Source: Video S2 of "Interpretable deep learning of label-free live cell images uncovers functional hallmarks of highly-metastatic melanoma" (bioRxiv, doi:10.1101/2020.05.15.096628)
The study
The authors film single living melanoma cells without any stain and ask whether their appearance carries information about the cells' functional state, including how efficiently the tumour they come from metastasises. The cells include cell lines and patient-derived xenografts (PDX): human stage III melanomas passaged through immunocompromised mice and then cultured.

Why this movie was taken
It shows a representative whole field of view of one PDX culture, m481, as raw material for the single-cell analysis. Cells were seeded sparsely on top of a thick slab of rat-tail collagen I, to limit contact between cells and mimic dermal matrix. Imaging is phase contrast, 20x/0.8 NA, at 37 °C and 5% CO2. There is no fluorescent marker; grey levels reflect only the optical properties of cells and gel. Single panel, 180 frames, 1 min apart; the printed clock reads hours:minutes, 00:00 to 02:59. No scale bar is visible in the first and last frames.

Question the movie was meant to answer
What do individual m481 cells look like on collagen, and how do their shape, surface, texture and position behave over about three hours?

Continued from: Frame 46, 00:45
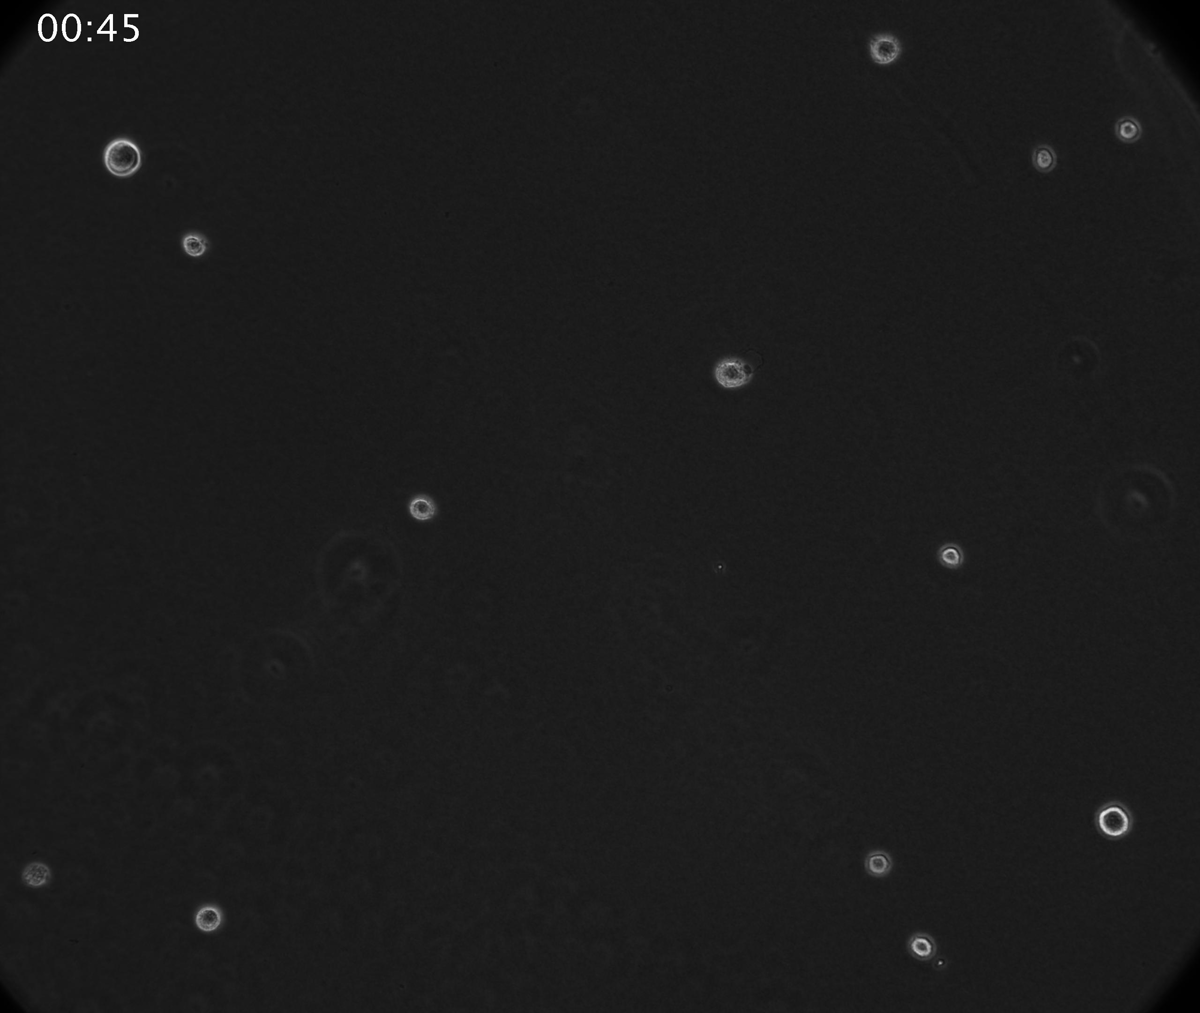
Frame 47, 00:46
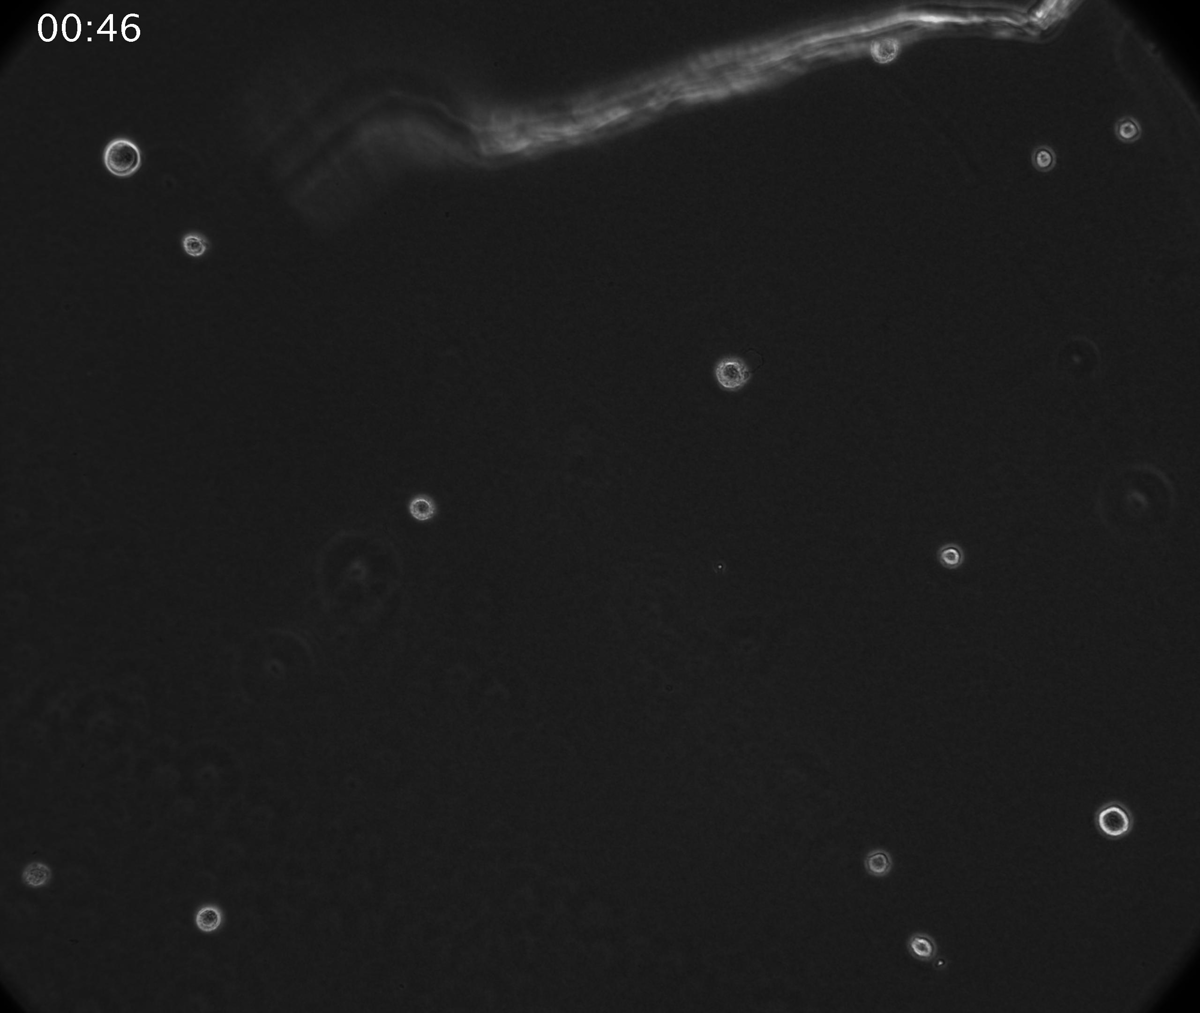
The granular cell near the centre pulls back most of its newest bleb within a minute. The dark-centred bleb that stretched its outline at 00:45 is reduced to a smaller, paler bulge on the same flank, and the body is nearly round again. Actin and myosin have probably rebuilt a contractile cortex under the detached membrane, so this sector still fails and repairs itself quickly. The cell gains no ground.

The long, fibrous strand now crossing the gel near the upper cells is not a cell process. It was absent a minute earlier, spans many cell diameters and runs out of focus at one end, so it is probably lint or a loose matrix strand drifting in the medium. The cell it overlaps stays in place, as do its neighbours, so there is no sign that it is dragging the gel.

The inner paired cell keeps its slight oval, and the lowest small cell near the large bright-rimmed cell looks slightly more elongated. No cell spreads.

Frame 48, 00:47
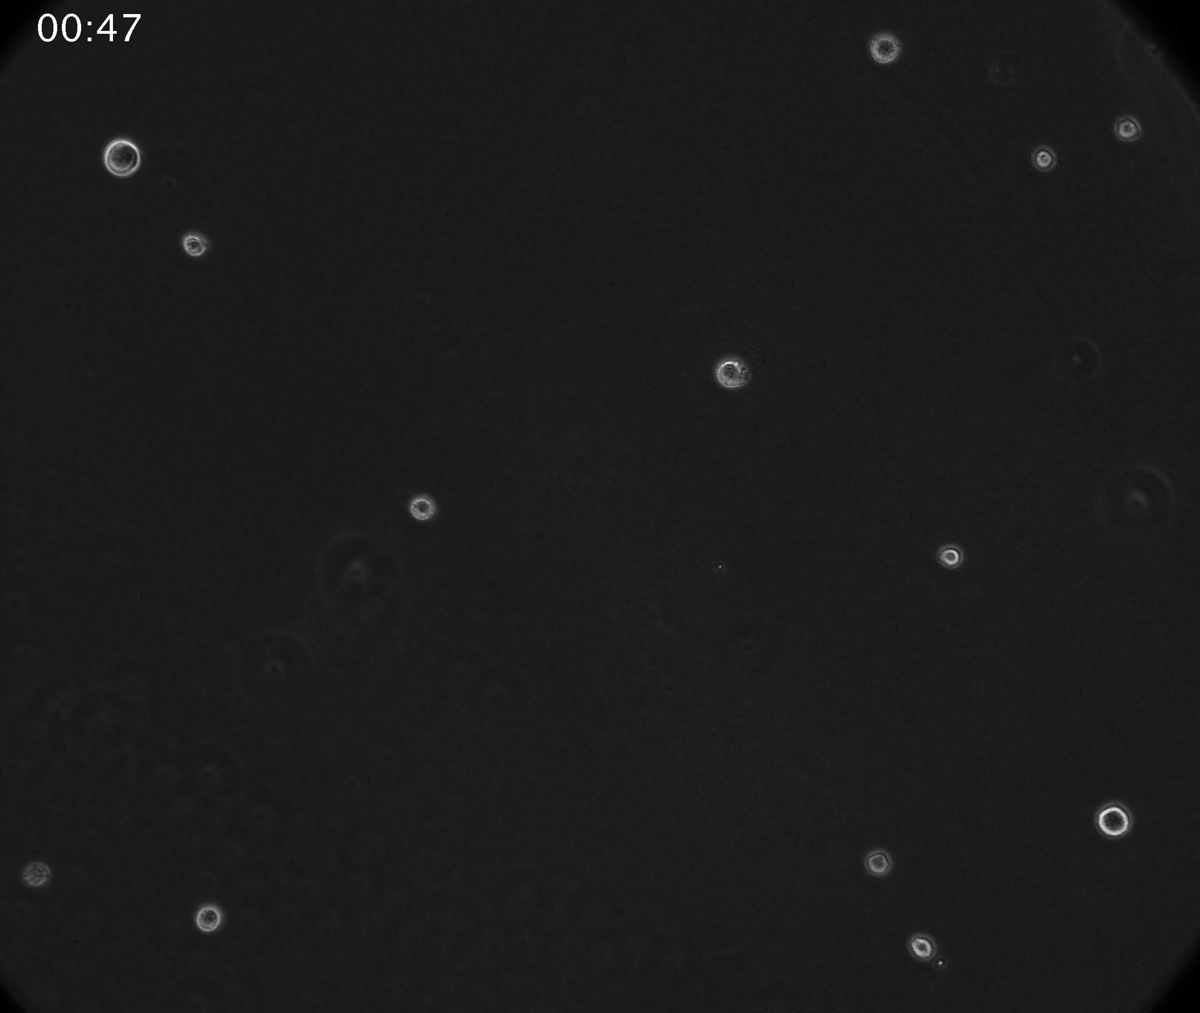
The granular cell near the centre blebs again before its last bleb is fully in. At 00:46 only a small, pale bulge remained on the flank facing the paired small cells; by 00:47 the bright rim is interrupted there and a cluster of small, dark-centred bulges fills the gap. The same sector therefore fails again almost at once, probably because its newly rebuilt cortex is still thin or poorly tethered to the membrane while myosin keeps the cell under pressure. Several small bulges rather than one large one suggest detachment at several points. The body stays put, so the blebs still yield no traction.

The fibrous strand has gone within a minute, which confirms that it was drifting and not part of a cell or of the gel. The cell it overlapped is round, intact and essentially unmoved. The lowest small cell stays slightly oval. No cell spreads.

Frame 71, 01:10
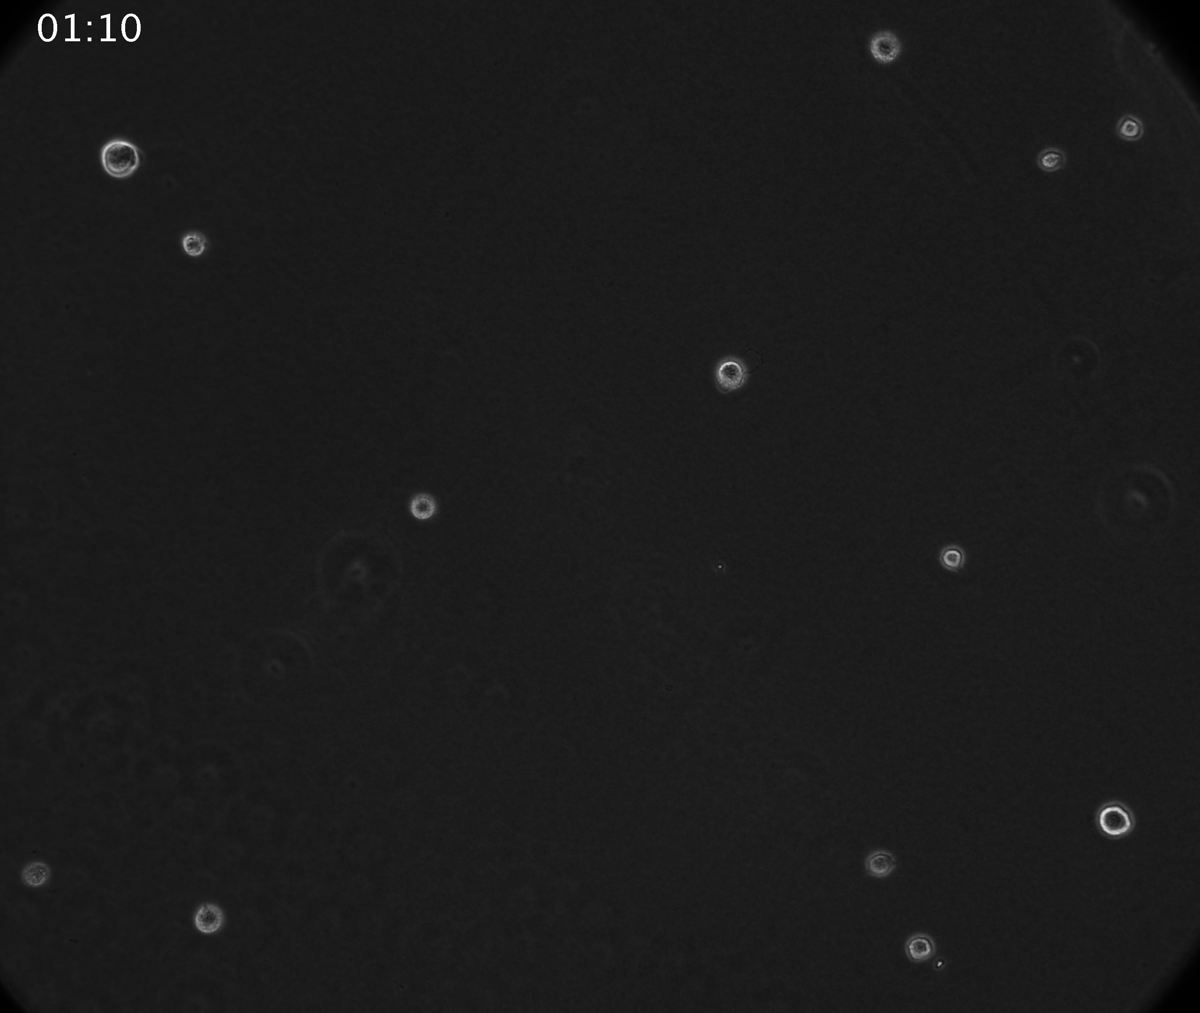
The inner paired cell now holds a polarity that earlier asymmetries in this field did not. It is nearly round until about 00:55, then oval from 00:58 to 01:10, with its bright core open on the side facing its partner. From the same point it creeps steadily that way, by roughly a quarter of its diameter, while the outer cell barely moves. Persistent shape and direction together make weak, adhesion-assisted crawling more plausible than a passing cortical imbalance, although slow rolling or tilting on the gel could look similar. No lamella is visible.

Two other cells show the first hints of grip. The small cell beside the large bright-rimmed cell dims and by 01:08 to 01:10 carries a pointed corner, and the cell between it and the central cell puts out a short, fine thread from 01:06. Both fit local adhesion to the fibres.

The granular cell near the centre repeats its cycle: its rim closes by 00:51, blebs reappear by 00:52 to 00:53, cluster from 00:55 to 01:00, and have subsided by 01:03. Only faint, pale swellings follow, on its opposite side, at 01:07 to 01:10, so its cortex is holding better. The faint loop outside it does not change, as expected for something fixed to the gel. The lowest small cell loses its point.

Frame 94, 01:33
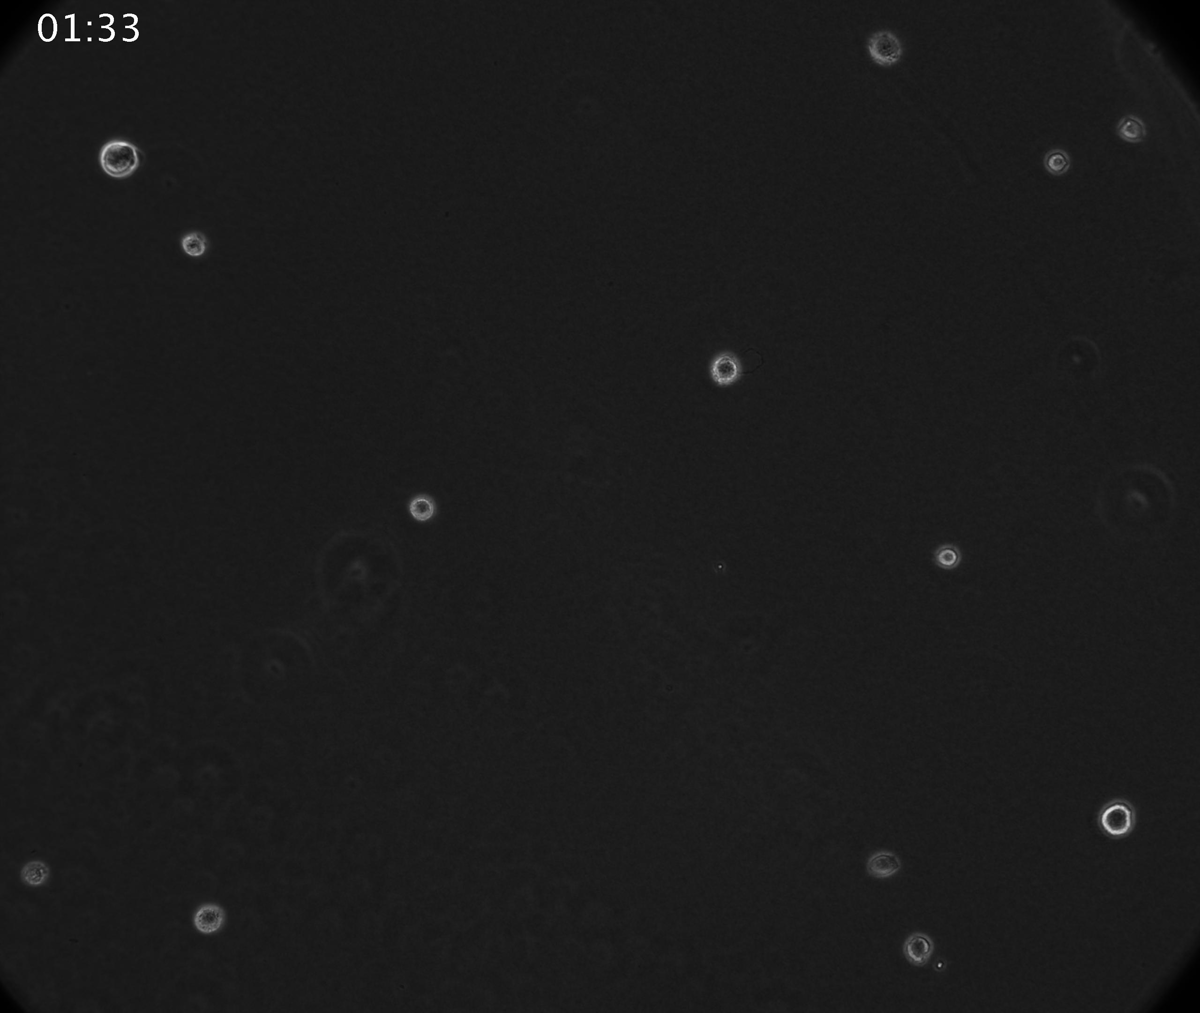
The cell near the large bright-rimmed cell is flattening onto the collagen. At 01:10 it was compact with a bright core; by about 01:21 the core has gone, and by 01:33 it is a broader, dull oval with a pointed corner. A thinner cell retards light less, so lost brightness together with a larger outline fits integrin grip spreading it, and is hard to explain by tilt alone. The uppermost cell also loses about a quarter of its contrast and broadens slightly, while rounded neighbours keep theirs, so focus drift is an unlikely cause. The small cell between the central and large cells becomes teardrop-shaped from about 01:21 to 01:30, with fine threads at its narrow end.

The granular cell near the centre shifts its body for the first time. From about 01:18 to 01:25 it moves by roughly a fifth of its diameter, away from the faint loop, while blebs open near its usual flank at 01:19 to 01:22 and on another part of its rim at 01:24 to 01:25. By 01:29 it is round and stationary. The step could reflect brief grip or rolling. As it leaves, more of the loop's line comes into view beside it, so the line is fixed to the gel: a gel feature, or material the cell laid down.

The inner paired cell rounds up by about 01:22 but keeps creeping toward its partner, by another fifth of its diameter, so crawling and rolling both remain possible.

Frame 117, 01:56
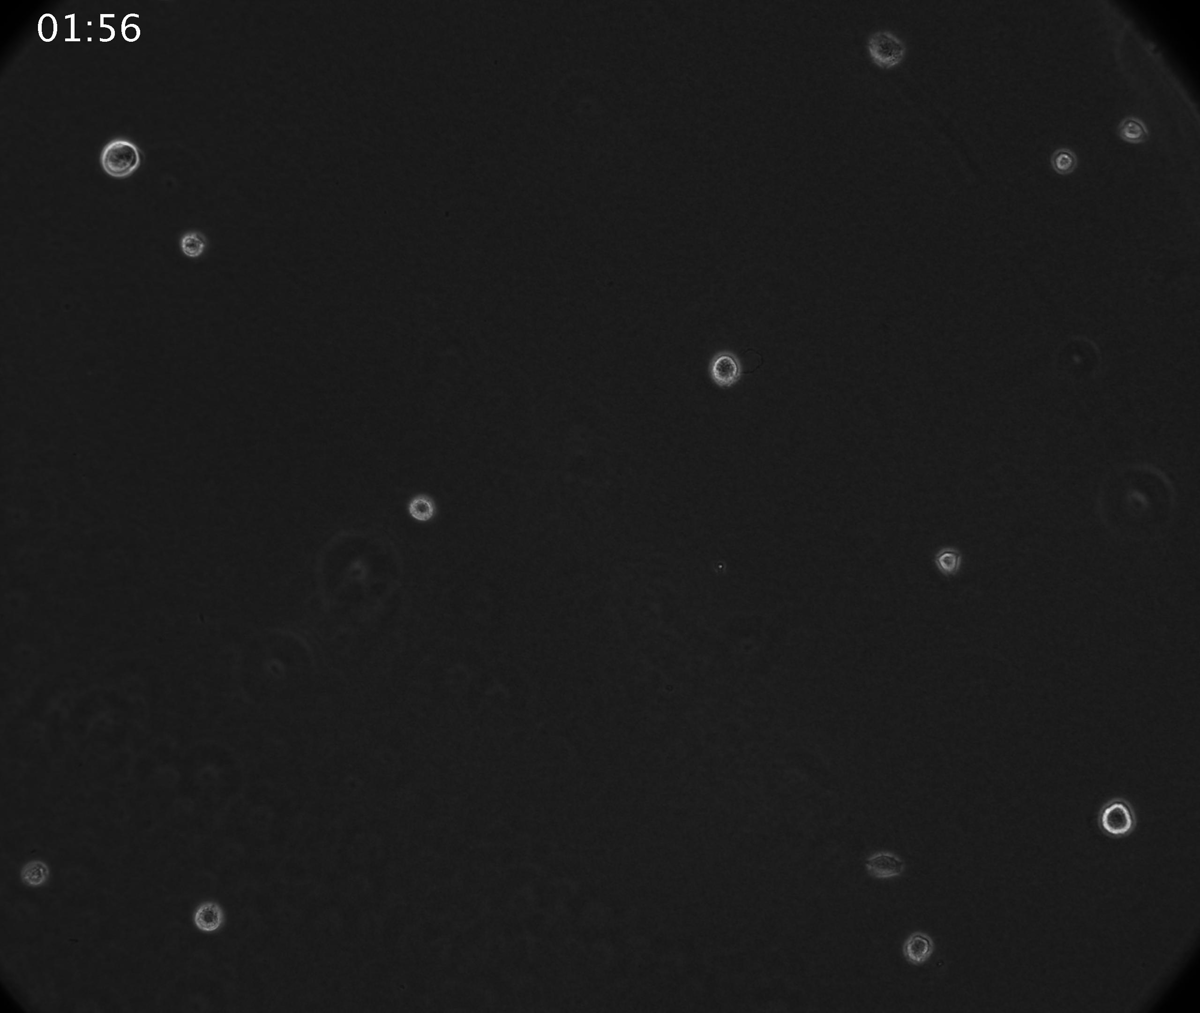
The dull cell near the large bright-rimmed cell now elongates as it flattens. It was an oval at 01:33, and by 01:56 it has lengthened by roughly a tenth into a lens with two tapered ends, with a further dark corner on one long side around 01:46 to 01:54, and without moving away. Such gradual, lasting stretching between points fits adhesions forming at opposite poles, with actin and contractile fibres pulling along that axis, though neither adhesions nor collagen strain can be seen. The uppermost cell follows more slowly: it loses its bright ring, and fine spoke-like lines and corners mark its edge, as expected of a spreading, anchored margin.

The granular cell near the centre blebs less often, at its usual flank at 01:39 and 01:42 and at the opposite pole at 01:46 to 01:49, so cortical failure is not confined to one sector. It gains no ground.

The inner paired cell creeps another quarter of its diameter toward its partner while staying round, so slow rolling or weak crawling remain possible. The small cell between the central and large cells becomes triangular again. A small bright body beside the lowest cell loses most of its contrast between 01:44 and 01:50, perhaps a membrane-bound fragment that ruptured.

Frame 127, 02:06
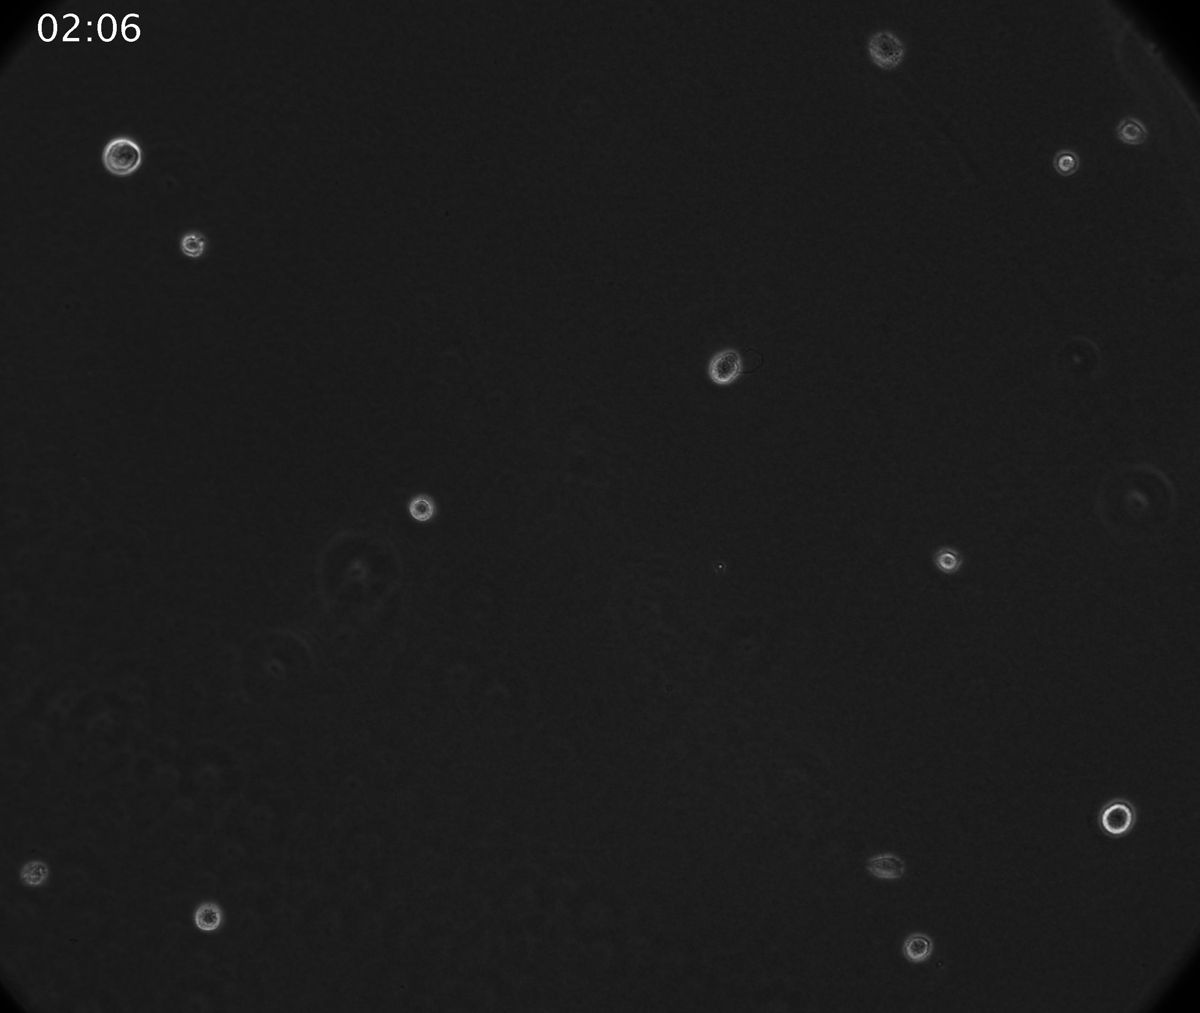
The granular cell near the centre abruptly becomes oval and is probably blebbing more strongly again. It is nearly round, apart from a brief lengthening at 01:56 to 01:57, until 02:04. A small dark bleb opens toward the paired small cells at 02:05, and by 02:06 a broad, pale-walled dome covers that pole and draws the whole outline into an oval with its centre almost unmoved. A large bleb with a wide neck, where a broad patch of membrane lifts off the cortex, explains this better than contraction around the waist, though a tilt could add to it. A change this fast is unlikely to be adhesion-driven spreading, and whether it lasts is still open.

The dull cell near the large bright-rimmed cell keeps its flattened lens shape but lengthens no further, so its spreading has stalled while its grip apparently holds. The outer paired cell has dimmed and broadened into a low, triangular shape since 01:56, the same change the dull cell began with. That makes a second small cell that is probably flattening, while the large bright-rimmed cell stays tall and bright. The inner paired cell closes the gap slightly more.

